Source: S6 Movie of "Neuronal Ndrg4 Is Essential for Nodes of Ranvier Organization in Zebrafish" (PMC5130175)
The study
The authors remove or reduce ndrg4 in zebrafish embryos, by CRISPR mutation or by a splice-blocking morpholino, and examine axons, Schwann cells, nodes of Ranvier and vesicles in the posterior lateral line nerve (PLLn).

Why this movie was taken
It is part of a time-lapse set following mitochondria and vesicles in the PLLn of control embryos and ndrg4 morphants. This one is a living, anaesthetised ndrg4 morphant at 48 hours post fertilization, injected at the one-cell stage with Rab5::YFP mRNA, which labels early endosomes (shown in green). A matching control is in a separate movie. Single panel, confocal, lateral view, anterior to the left and dorsal to the top, 28°C. The caption gives one image every 425 ms for 2 min; the file has 370 frames, which at that interval would be about 2.6 min, so the exact duration is unsure. No clock or scale bar is mentioned.

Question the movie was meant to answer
How do Rab5-labelled vesicles behave along the PLLn when ndrg4 is knocked down?

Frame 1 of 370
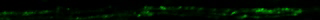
The posterior lateral line nerve carries bundled sensory axons from a ganglion behind the ear, toward the head, out to the neuromasts of the trunk and tail, with Schwann cells ensheathing them. These axons take up membrane and receptors by endocytosis. The GTPase Rab5, in its active form, sits on the resulting early endosomes and recruits effectors that tether and fuse them before cargo is recycled or passed on toward degradation. In axons generally, kinesins carry cargo toward the terminals, here tailward, and dynein carries it back to the cell body, while many early endosomes only jiggle or pause. The experiment asks whether these compartments still move and distribute along the nerve when Ndrg4 is depleted.

At this moment, Rab5::YFP marks endosomes spread unevenly along at least two roughly parallel strands of the nerve, probably axon fascicles. Distinct spots alternate with dim stretches, and toward the tail several spots merge into an elongated cluster, with a fainter strand ventral to it. The cluster could be endosomes gathered in one axon, or neighbouring axons overlapping below the resolution limit. Because the mRNA was injected at the one-cell stage, some spots may belong to Schwann cells. One frame cannot separate moving from stalled endosomes, nor show that this patchiness comes from Ndrg4 loss.

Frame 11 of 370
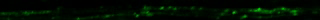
Axonal transport of early endosomes is still running in this ndrg4 morphant, although most Rab5-positive compartments hold their place over these roughly 4 s. In the sparse headward stretch, one faint endosome travels tailward along the dorsal strand in nearly even steps, without a visible pause, until it reaches a dim parked spot after about 3 s. Diffusion or jiggling would not give such a straight, steady run, so a motor is probably hauling it along microtubules. If it lies in a sensory axon, tailward means anterograde and points to a kinesin. One frame later there are two spots, one tailward of the meeting place and one already headward of it. The runner probably passed while the parked endosome set off the other way, though exchange of direction between the two cannot be excluded.

In the bright tailward cluster, one spot stays almost still and then appears to shift headward, hinting at dynein, but crowding makes its identity insecure. Many spots in the middle and ventral strands remain parked, perhaps tethered, between runs, or in Schwann cells. Depletion therefore has not abolished movement; whether it slows it needs the control.

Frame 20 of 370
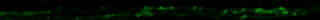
Dynein-type retrograde traffic now dominates the visible movement: over about 4 s, several Rab5-positive endosomes run headward while neighbours stay parked. At the tailward end of the bright cluster, an elongated compartment pulls away from a spot that hardly moves, slowly at first and then faster, until it closes on the rest of the cluster. It may be one tubular endosome or several travelling together. Another endosome leaves the cluster's headward edge and keeps going. Because stationary spots lie among these runners, drift of the embryo cannot explain the motion.

In the sparse dorsal strand, the endosome that set off headward from the earlier meeting runs on in even steps, and a second one follows it from the side of the middle cluster. The tailward runner, now faint, continues to the edge of that cluster, so both directions are in use on this strand. If these are sensory axons, dynein is probably carrying internalized receptors and membrane toward the ganglion. The slow start of the elongated compartment fits a tether releasing or motors engaging, though neither is visible. Ndrg4 depletion has not blocked retrograde movement.

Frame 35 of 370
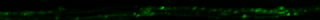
Retrograde transport continues over these roughly 6 s, with individual endosomes switching between pausing and running. In the sparse dorsal strand, the second of the two headward endosomes keeps going, somewhat unevenly but without an evident reversal, until it reaches a parked spot and can no longer be resolved. The endosome that left the headward edge of the tailward cluster runs headward throughout and passes a parked compartment that stays behind. Such long directed runs strengthen the case for dynein on microtubules.

Just tailward of the middle cluster, another endosome hesitates, then moves headward to a stationary neighbour; the two become one brighter spot that persists. Rab5 effectors tether and fuse early endosomes in other cells, so docking or fusion is possible, but two compartments overlapping within the resolution limit would look the same.

Behind the tailward cluster, one endosome waits, creeps headward, then slows near the cluster, while a second approaches from farther tailward. Crowding, tethering or motor detachment could each slow it. Most other compartments stay parked, including the bright ventral one, so the morphant nerve retains both mobile and stationary endosomes.

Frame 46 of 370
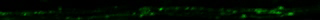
Transport in this morphant nerve runs clearly in both directions over these roughly 4.5 s. In the sparse headward stretch, one ventral endosome runs tailward for about 2 s, then slows and stalls short of a parked neighbour; another heads tailward along the headward strand until it reaches a stationary group. If these lie in sensory axons, kinesin probably drives both.

Meanwhile a faint dorsal endosome leaves the middle cluster headward, quickly at first, then almost stops. Farther tailward on the dorsal strand, a small endosome arrives from the tailward side at a parked pair. The pair's headward member elongates about 2 s later and releases a spot headward, while both members stay where they were. The newcomer may have passed after a brief contact, or the spot may have budded off or been an unresolved neighbour.

Behind the tailward cluster, two neighbouring endosomes draw together into one persistent spot, and another moves headward into an elongated compartment. Rab5-dependent tethering or fusion could explain both, but so could unresolved overlap. Large stationary endosomes remain, so Ndrg4 depletion abolishes neither direction of movement.

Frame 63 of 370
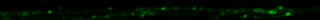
A long-parked endosome shows that parking is reversible. In the sparse stretch, the ventral compartment that had not moved since the start sets off tailward, slowly at first, and covers ground through the rest of these roughly 7 s, probably because kinesin has engaged or a tether has released. A dim spot remains at its old place. The endosome that had stalled just headward of it stays put, then starts back headward near the end, so it too only paused.

On the dorsal strand, the spot released from the parked pair runs headward at nearly constant speed until it meets the bright parked spot, which briefly elongates and then shifts slightly tailward. This could be contact, docking or overlap. Both members of the pair stay behind.

In the tailward cluster, an endosome-rich mass slides headward and gathers into a compact, brighter group, while its dorsal neighbour stays fixed. Dynein pulling against drag or tethers could produce this slow shift, and the fixed neighbour excludes embryo drift. The faint dorsal endosome near the middle cluster also makes one short headward jump and parks.

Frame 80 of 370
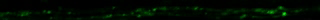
Rab5-positive endosomes in this morphant nerve show several modes of movement over about 7 s: fast runs both ways, and slow creep. The formerly parked ventral endosome speeds up tailward and reaches parked neighbours, where its identity is lost, while the one that had stalled near it runs headward to the strand beyond. Another faint one makes a quick headward run within this sparse stretch, then almost stops. Between the middle and tailward clusters, an endosome crosses tailward in large, even steps. In axons, these paths fit dynein headward and kinesin tailward.

The bright ventral endosome behind the tailward cluster instead edges headward throughout, while its dorsal neighbour stays fixed, so embryo drift is excluded; motors may be pulling against drag or tethers. In the cluster itself, a smaller endosome runs tailward onto the large mass, which then shifts slightly tailward. The parked endosome at the headward edge of the middle-to-tail dorsal strand creeps headward, pauses, then pulls away from its neighbour. Farther headward, a small spot separates from a bright compartment, which dims, and parks nearby; fission or departure of an unresolved neighbour could explain this.

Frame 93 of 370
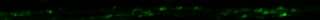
Individual endosomes now show that travel direction is not fixed. The endosome that had pulled headward off the dorsal strand reaches the edge of the middle cluster, waits about a second, then runs back tailward to the compartment it had left, where a single brighter spot persists. A shift between dynein and kinesin engagement probably explains the round trip, which took about 5 s; fusion and unresolved overlap at the end remain indistinguishable.

Elsewhere, an endosome in the sparse stretch runs headward onto a parked pair, and a spot emerges beyond at almost the same pace while the pair stays, so it most likely passed without docking. A ventral endosome runs tailward into the middle cluster, while along the dorsal strand one waits, then moves headward to a neighbour.

In the tailward cluster, the large mass creeps headward, fastest midway, then settles, and a smaller compartment ahead of it moves farther; fission is possible. The bright ventral endosome has stopped its headward creep. Ndrg4-depleted nerves thus retain starting, stopping and reversal.

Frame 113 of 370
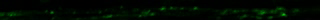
Rab5-positive endosomes keep reversing, leaving and separating from parked groups over these roughly 8.5 s. Behind the tailward cluster, one elongated compartment swings headward to the cluster's edge, back, headward again and then tailward beyond its starting place. Neighbours hold still, so opposing motors probably alternate on one compartment. The faint dorsal endosome that had left the middle cluster headward and then parked makes a short, fast tailward run and stops again, probably by engaging kinesin after dynein.

In the sparse stretch, another endosome travels headward in a long run. The middle cluster's dorsal, headward part thins late in the interval as a faint endosome moves off headward. On the dorsal strand tailward of that cluster, an elongated compartment resolves into two spots that spread in opposite directions. Opposing motors could have split one endosome, but separation of two unresolved neighbours fits equally well.

The slanted compartment at the tailward cluster's headward end first draws together headward, then dims within about 3 s as a fainter spot leaves it, so departure of cargo is more likely than loss of focus. The bright ventral endosome stays put while a smaller one moves headward from beside it.

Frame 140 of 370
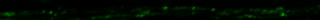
Rab5-positive endosomes in this morphant nerve still detach from parked groups and reach others, in both directions, over about 11.5 s. A ventral endosome leaves an elongated compartment, speeds up tailward and disappears into the middle cluster. The compartment it left persists, so this may be fission or departure of an unresolved neighbour; kinesin probably drives the run if this is an axon. A fainter endosome also appears to run tailward beyond the tailward cluster.

In the ventral strand of that cluster, one endosome moves quickly headward to a neighbour, and the joined spot then creeps headward and elongates. Dynein pulling the pair against drag or tethers fits, whether they fused or only docked. Another spot emerges just headward of the cluster and parks.

The cluster's large mass, earlier seen settling, fades within about 2 s; dispersal or loss of focus could explain this. The bright ventral endosome stays fixed.

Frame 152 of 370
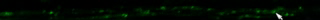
The bright ventral endosome behind the tailward cluster, fixed in recent notes, now slides slowly tailward. It holds still for about 2 s, then advances in small steps while its dorsal neighbour keeps its place, so embryo drift is excluded. Since it earlier crept headward, this parked compartment can be pulled either way, probably because kinesin now outpulls dynein and whatever tethers it, if it lies in an axon.

Elsewhere headward transport dominates. A closely spaced pair leaves the ventral edge of the middle cluster and travels headward throughout, staying together, as linked endosomes or one elongated compartment would. A faint endosome leaves from just ventral to a parked dorsal one, runs headward steadily, then slows. At the tailward end, one endosome runs quickly headward and parks, while another probably passes on toward the cluster. In the sparse stretch, a faint endosome appears to move tailward unevenly. The authors' arrow now marks an endosome within the tailward cluster, whose behaviour cannot yet be judged.

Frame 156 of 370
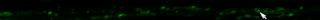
Dynein is probably hauling the endosome the authors marked. In under 2 s it runs headward through the tailward cluster in nearly equal steps, without a visible pause, and reaches the parked compartment at the cluster's headward side. The surrounding Rab5-positive endosomes hold their places, so this is neither drift nor diffusion. Its smooth passage suggests that crowding does not necessarily block transport, although it may be in a different axon from the parked ones.

In the sparse stretch headward of the middle cluster, two endosomes that had approached from opposite sides overlap at the start and then draw apart: one keeps running headward in even steps, while the other runs tailward for about a second and stops near a dim spot. They most likely crossed, one on dynein and one on kinesin, perhaps in separate axons.

Behind the tailward cluster, the ventral endosome that had been sliding tailward meets a small neighbour; they become one spot that persists, through docking, fusion or overlap. The ventral pair below the middle cluster tightens into one spot and creeps headward. Fast retrograde runs clearly persist in this morphant.

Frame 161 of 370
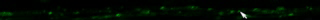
Dynein probably carries the authors' marked endosome out of the tailward cluster. It hesitates at the parked compartment for under a second, then runs headward in fairly even steps toward the next stationary group. The compartment therefore slowed it at most briefly. A second endosome follows headward along nearly the same path but merges with that compartment, through docking, fusion or overlap, while a ventral one likewise closes on its neighbour.

At the tailward edge, two endosomes approach each other: one leaves its parking place tailward, gaining speed, as the other comes headward. Kinesin and dynein thus appear active within the same short stretch, perhaps in different axons. Between the strands of the middle stretch, a small endosome runs tailward for about a second, then stops.

In the sparse stretch, the headward member of the two that crossed keeps running steadily headward, and the tailward one stays parked, so neither has reversed. The bright ventral compartment below the middle cluster keeps creeping headward.

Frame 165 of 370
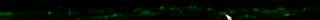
The marked endosome keeps its separate identity as dynein probably carries it past a parked compartment. It runs headward onto that compartment, and the two briefly look like one brighter, slanted body. It then emerges along the ventral side and continues more slowly toward the next stationary group, while the parked compartment stays put. This meeting was therefore a passing overlap or brief contact rather than lasting fusion, which weakens fusion as the default reading of earlier mergers.

The approaching pair at the tailward edge likewise merges for about a second, then separates; they may have passed each other or rebounded. In the sparse stretch, endosomes converge from opposite directions, one moving tailward in fairly even steps.

The bright ventral endosome behind the tailward cluster slides headward again, elongating, as does the ventral one below the middle cluster. Dynein may be regaining the upper hand over kinesin or a tether, because neighbours hold still.

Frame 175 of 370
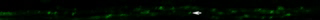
Dynein is probably carrying the marked endosome out of another encounter and into a longer retrograde run. It coincides with the next parked compartment for about a second, forming one compact spot, then emerges headward and covers even steps for about 3 s without a visible pause. The parked compartment stays behind, so this second meeting again looks like passing overlap or brief docking rather than lasting fusion.

From the tailward edge, another endosome runs headward quickly between the large dorsal mass and the bright ventral compartment, slows inside the cluster, then moves on. Its slowing could reflect contact, drag or a brief loss of motor engagement. A smaller ventral endosome there starts tailward, probably pulled by kinesin if it is axonal.

In the sparse stretch, the close pair separates: one endosome shifts tailward and parks, while the other moves unevenly headward toward a stationary neighbour. Below the middle cluster, the ventral endosome's headward creep fades almost to a stop.

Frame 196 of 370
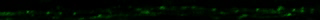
Dynein probably carries the marked endosome almost to the middle cluster: it keeps running headward for about 3 s more, then fades just short of a parked dorsal compartment on the tailward side of that cluster, and its identity is lost. In the tailward cluster, another endosome repeats the passing behaviour. It runs headward onto a stationary compartment, which briefly brightens and elongates, emerges ahead of it and reaches the next parked spot, while the first compartment remains. This again favours overlap or short contact over lasting fusion.

The smaller ventral endosome continues tailward in slow steps until it draws close to the bright ventral compartment. Kinesin working against drag would fit if this is an axon. Late in the interval, a bright endosome enters from the headward end of the field and runs tailward fast and evenly, a clear anterograde-type run.

In the sparse stretch, the endosome just tailward of a parked neighbour creeps headward to it, then one moves tailward past its starting place, so opposing motors probably alternate. Below the middle cluster, a spot emerges from the formerly creeping ventral compartment and moves slowly headward, by fission or separation of unresolved neighbours.

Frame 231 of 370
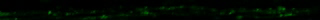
Kinesin probably drives two bright endosomes tailward in succession, if they are in axons. The first, already running, passes a parked compartment and probably stops near a small group in the sparse stretch. The second, which the authors mark, enters at the headward end of the field and runs tailward for about 6.5 s at nearly constant speed. It passes the same parked compartment, which stays behind, then reaches the group, where its identity is lost. Passing without joining again favours overlap or separate axons over fusion.

At that group, an elongated compartment had already resolved into two. Its headward part later moves headward, faster near the end, although the marked endosome's arrival makes identities uncertain.

In the tailward cluster, endosomes running headward and one running tailward reach the same parked compartment within seconds of each other. The joined body stays elongated for about 3 s, then part of it moves off headward and fades, leaving the parked compartment. Farther headward, a double compartment draws together into one bright spot and resolves into two again. Most larger compartments stay parked, so Ndrg4 depletion leaves fast transport in both directions; any change in its frequency needs the control.

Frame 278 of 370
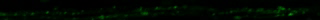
Large endosomes mostly stay anchored over these roughly 20 s, while smaller Rab5-positive ones run among them in both directions, so the two populations persist in the morphant nerve. In the sparse stretch, a ventral endosome runs tailward for about 7 s, passes the parked ventral compartment and reaches the middle cluster, as kinesin would carry it. At nearly the same time, one separates from a parked dorsal spot and runs headward across most of that stretch, probably on dynein.

Tailward of the middle cluster, an endosome leaves the cluster's dorsal side, runs tailward along the dorsal strand and parks as a bright spot. About 6 s later a spot leaves from there headward, back to the cluster, while a bright spot stays; fission or departure of an unresolved neighbour could explain this.

At the tailward end, the bright ventral compartment changes from an elongated body to a compact, brighter one within about 3 s, then shifts back and forth with little net travel, as balanced motors or a tether would allow. Dorsal to it, a small endosome moves headward for several seconds and parks beside the large mass, which stays fixed. Farther headward, an endosome at the edge of the bright tailward stretch creeps headward, leaving its neighbour behind.

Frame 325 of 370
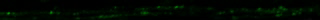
Kinesin probably drives the clearest new event, if this is an axon. A bright endosome enters from the headward end and runs quickly tailward for about 5 s to a parked compartment, overlaps it for about a frame, and emerges on the tailward side while the compartment stays. It halts for about 1.5 s beside a dorsal parked spot, then runs on. It briefly coincides with an endosome coming the other way, and both continue, so they crossed; the tailward one is nearing the middle cluster as the interval ends. A second, slower endosome trailing the first does join the parked compartment. The single brighter spot persists and creeps slowly tailward, so docking, fusion or unresolved overlap are possible there. Late on, another bright endosome enters at the headward end, also heading tailward but soon slowing.

Behind the middle cluster, a dorsal endosome creeps tailward, speeds up and parks. The bright ventral compartment in the tailward cluster dims and elongates while edging tailward. The large mass dorsal to it stays put, so embryo drift is unlikely; net motor pull or separating neighbours could explain the spread. The morphant nerve thus still combines fast runs with slow, restrained creep.

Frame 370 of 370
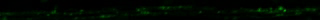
Motors keep moving Rab5-positive endosomes both ways to the end of this recording. The bright endosome that entered last advances tailward at roughly a third of the pace of the earlier fast runs, while a smaller one leaves the parked group and comes headward toward it. They meet and form one spot that stays for about a second. One endosome then leaves tailward and reaches the parked group, and another runs headward and out of the field. Crossing is the simplest reading, as in earlier meetings, but identities cannot be kept through the overlap, and a third small endosome also arrives from the headward side. Opposing pull by kinesin and dynein, or drag, could explain the slow approach.

Between the middle and tailward clusters, an elongated compartment resolves into two. One part stays, while a faint endosome appears progressively farther headward, probably hauled intermittently by dynein after fission or separation from a neighbour. In the tailward cluster, a bright endosome enters from the tailward edge, runs headward for about 4 to 5 s with one brief slowing, and ends beside the large dorsal mass. The mass itself stays anchored.

Ndrg4 depletion therefore leaves both transport directions operating; subtler defects in speed, pausing or frequency require measurement against the control.

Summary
Early endosomes collect internalized membrane and receptors. In axons, kinesins generally carry cargo tailward toward the terminals, and dynein carries it headward to the ganglion. Times assume 425 ms per frame.

In this ndrg4 morphant nerve, Rab5::YFP marked large, mostly parked endosomes with smaller ones running among them. A tailward run was visible in the first 4 s and headward runs by 8 s. Parked endosomes could start (from about 19 s), one made a round trip (about 31-37 s), and another swung back and forth (about 39-48 s). The authors' marked endosome ran headward from about 64 s, passed parked compartments at roughly 69 and 71 s, and was lost just short of the middle cluster at about 77 s. A second marked endosome ran tailward for about 6.5 s, from 86 to 93 s. Further bright endosomes entered tailward at about 124 and 134 s; the first passed a parked compartment and ran on, the second advanced slowly and met one coming headward. Large compartments crept both ways while neighbours held still, probably reflecting motor pull against drag or tethers. Traffic continued to the end, about 157 s.

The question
This movie answers the question partly. With ndrg4 knocked down, Rab5-positive vesicles still move along the nerve in both directions: some run steadily, others pause, creep or reverse, and many stay parked. Frames 152-183 show the clearest headward run, frames 204-219 the clearest tailward run, and frames 46-80 a long-parked endosome starting and running tailward while its stalled neighbour turns back headward. Depletion therefore did not abolish early endosome transport here. The authors' control movie likewise has parked compartments and one marked run in each direction, and in mouse hippocampal axons Rab5 endosomes range from stationary to highly processive and move both ways (PMC6385319), so the repertoire looks ordinary. Whether speed, run length, pausing or the mobile fraction changed remains open: the control file has far fewer frames and neither movie a scale, so this needs calibrated kymographs and more embryos. Residual Ndrg4 could also support transport, and some parked spots may lie in Schwann cells.

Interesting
1. The marked endosome coincided with parked compartments at frames 161-175, then emerged and left them behind, and many other runners did the same. This could be brief docking, or passing in a separate microtubule lane or axon. I am confident that it passed, but not of the mechanism. Two-colour labelling of single axons with super-resolution imaging could separate these possibilities.

2. The bright ventral compartment crept headward (frames 63-80), tailward (140-152), then headward again (161-165) beside stationary neighbours. Opposing motors may pull against a tether. I am fairly confident of the motion, but the cause is a guess. Dynein or kinesin inhibition, with microtubule imaging, could test it.

3. Four bright endosomes entered from the headward end and moved tailward through the same stretch (from frames 190, 204, 292 and 317). The first three passed a parked compartment; the last met an oncoming endosome, and spots then left in both directions. Rab5 endosomes may supply membrane or signals to distal axons. I am confident of the direction, less so that they are axonal or of identities after overlaps. Mosaic neuronal Rab5 labelling with tagged receptors could identify the cell and cargo.

